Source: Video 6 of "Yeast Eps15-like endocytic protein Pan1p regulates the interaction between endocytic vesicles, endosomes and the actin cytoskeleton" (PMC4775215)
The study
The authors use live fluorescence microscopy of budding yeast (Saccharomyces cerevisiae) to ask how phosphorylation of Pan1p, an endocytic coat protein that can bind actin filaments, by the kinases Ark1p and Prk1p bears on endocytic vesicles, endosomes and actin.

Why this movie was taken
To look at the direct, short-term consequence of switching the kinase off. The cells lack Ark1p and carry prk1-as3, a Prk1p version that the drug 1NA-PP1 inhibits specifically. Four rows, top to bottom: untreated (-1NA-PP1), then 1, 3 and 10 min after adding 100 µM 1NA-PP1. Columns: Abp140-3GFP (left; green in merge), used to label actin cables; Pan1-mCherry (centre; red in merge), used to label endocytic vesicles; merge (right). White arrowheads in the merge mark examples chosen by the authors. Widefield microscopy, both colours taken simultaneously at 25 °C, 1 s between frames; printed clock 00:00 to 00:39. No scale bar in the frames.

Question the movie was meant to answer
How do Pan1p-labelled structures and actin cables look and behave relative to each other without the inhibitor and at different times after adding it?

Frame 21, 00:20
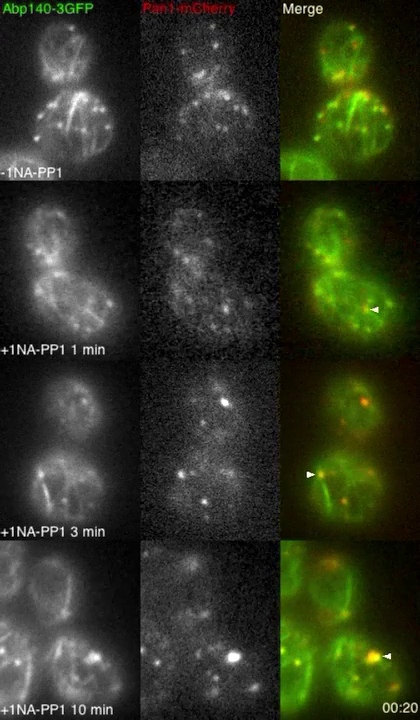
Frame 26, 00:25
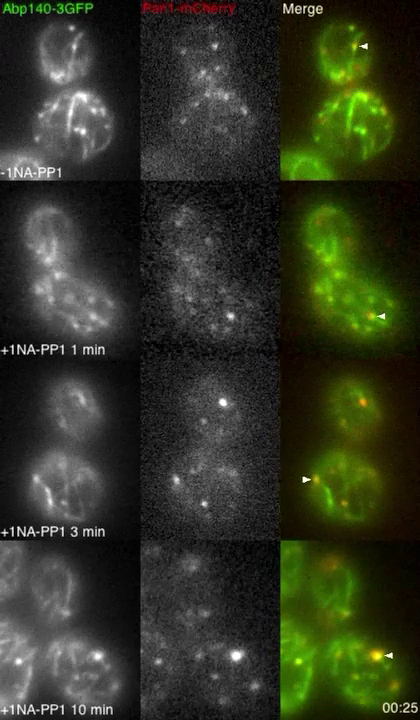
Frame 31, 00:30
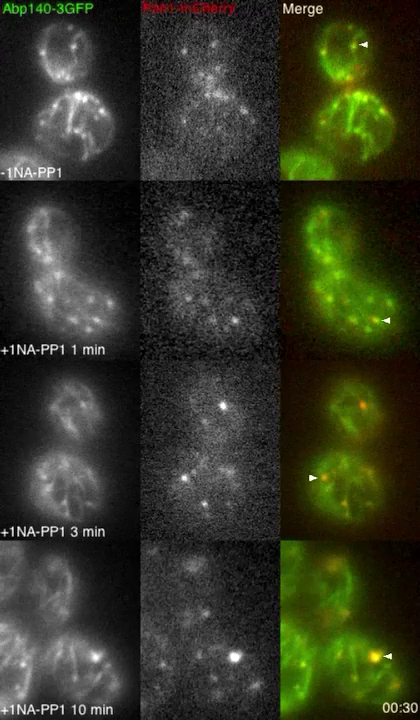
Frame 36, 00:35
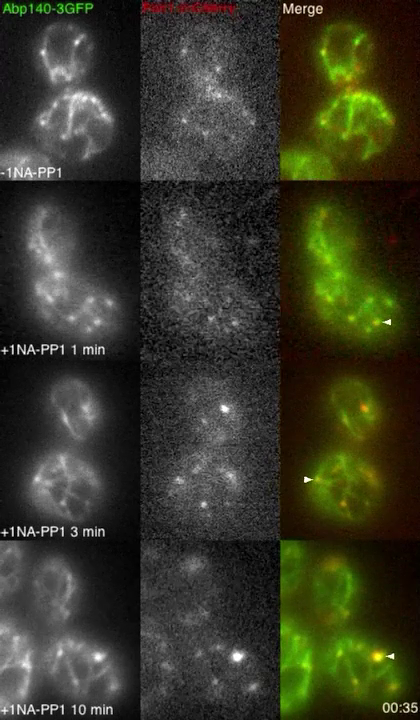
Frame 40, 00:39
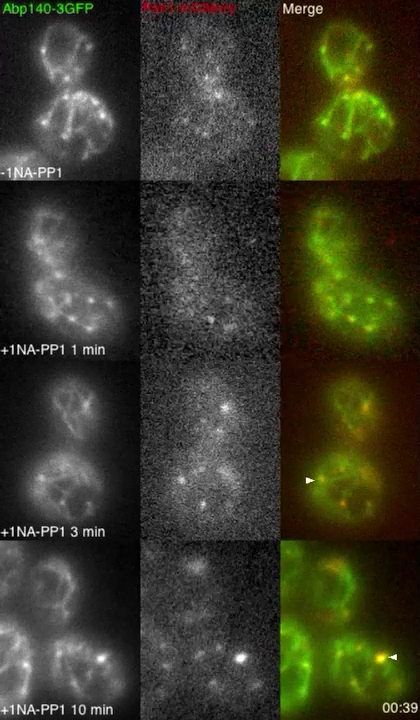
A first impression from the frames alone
A coated vesicle-like spot reverses direction along the line of an actin filament. Seen: a Pan1p spot gains Abp140, steps inward and toward the neck as a straight Abp140 filament appears on its cortical side, then travels back away from the neck roughly along that filament with Pan1p still present. Background knowledge: the coat normally leaves around internalization, and cable-linked movement is usually described as directed. Inference: within about a minute of losing Prk1p activity, a retained coat may let a vesicle be pushed, held and carried back by the same filament. Bidirectional motion needs either two drivers or a filament that itself moves.

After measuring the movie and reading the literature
One vesicle-like spot reverses beside an actin filament
In one yeast cell imaged about a minute after a kinase was switched off, one endocytic coat spot moved toward the bud neck with an actin filament on its far side and then came back along the line of that filament; whether losing the kinase had anything to do with it is untested, and the paper already shows this spot in a figure.

The tests that would settle this cannot be run: there is no membrane or cargo marker, no mark on the filament, one focal plane, and one field per condition. What follows is one spot in one cell.

Yeast endocytic vesicles are usually described as fixed to actin cables and carried by cable flow. About a minute after Prk1p was inhibited, one Pan1p spot, of 14 tracked in that row, moved 0.83 µm inward and toward the neck in frames 16-21, then 1.16 µm back in frames 21-34 at 89 nm/s. The trace is continuous from about frame 7, neighbouring actin spots stay still, and both colours were captured together. The turn is therefore real at the level of the spot.

The description needs four changes. Abp140 was present from the first frame. The spot had already gone neckward and partly back before frame 16. The return follows the filament line but not the outward path: they separate by 8.5 px by frame 34. And the spot sits at the end of the visible filament, whose far edge is nearly still while its projected length goes from 0.84 to 1.48 and then 0.80 µm.

Two things count against a simple track. The spot broadens and its Abp140 dips at the turn, and it is blurred again in frames 4-6; its total signal is kept, which suits a focus change, but a swap of two spots is not excluded. A cable tilting out of focus would give the same length changes.

The simplest account is a compartment that stays bound to a cable whose visible end moves. A spot in the 3-minute row sits on the tip of a swinging cable. The driver of the neckward leg is unknown.

Kinase loss as the cause is not supported. With equal track lengths, reversals of 4 px or more occur in 0 of 14 untreated tracks, 1 of 7 at 1 min, 0 of 5 at 3 min and 0 of 9 at 10 min. Video 4 gives no clean repeat along a filament; Video 5 has one faint looping spot and no actin label. Wild-type endosomes may also reverse, though that tracking is unsafe.

Fig 5A shows this very spot, described as stably associated with and moving on cables, and a clump track in Fig 4-figure supplement 1 also doubles back. What remains is an unremarked detail of a published example, of low weight.

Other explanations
1) Out-of-plane pivoting or bending of an anchored cable changes the projected length and carries the spot. FOR: near-fixed pole-side edge, transient broadening with flux kept, diverging paths, cable swing in the 3-min row. AGAINST: nothing decisive; single widefield plane. About 25%; overlaps the best explanation.
2) Actin-tail propulsion neckward, then tail shrinkage. FOR: filament lies behind the outward spot and lengthens. AGAINST: return runs toward the tail; no Arp2/3 marker or inhibitor. About 12%.
3) Identity swap near frames 21-22. FOR: broadening, Abp140 dip, better two-spot fit. AGAINST: continuous trace, steps of at most 3.7 px there, flux conserved, equal gain from two-spot fits in other frames. About 8%.
4) Drift or channel offset: rejected.
The driver of the neckward leg (myosin V, cable growth, tail) cannot be separated.

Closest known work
PMC4775215 (source, opened): nearest. Same event in Fig 5A; prolonged association and movement on cables reported. Left as new: only the unremarked turn-back and the near-fixed far edge of the filament, in one spot. PMC8628263 (opened, passages): same group, Pan1p and epsins bind vesicles to cables; vesicles said to move with the velocity and direction of cables; no reversal in the passages searched. Abstracts only: PMC7900418 (Bnr1 at neck assembles mother cables), PMC2605553 (fission-yeast cable flow model). Huckaba 2004 and Toshima 2006 are cited in the source but did not come up in the searches and were not read; they may contain reversals.

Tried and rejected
Drift, cell movement: rejected. Constant channel offset about 1.4 px: corrected in overlays. 'Same ground' return: tested and dropped. Kinase effect: all tracks of 10 frames or more gave untreated 0/24, 1 min 1/14, 3 min 2/8, 10 min 2/14 at 4 px; 1 min alone p=0.37, pooled p=0.077; after length matching the 3 and 10 min cases fall below threshold (0/5, 0/9) and only this spot remains, so the pooled hint is withdrawn. One field per condition; tracks in a cell are not independent. First Video 4 tracking followed the saturated clump edge and is discarded; a seeded track there was lost near frame 13. Hse1 endosomes in wild-type Video 1: two short tracks with 8 and 10.5 px reversals, mislinking likely, but they speak against reversals needing kinase loss.

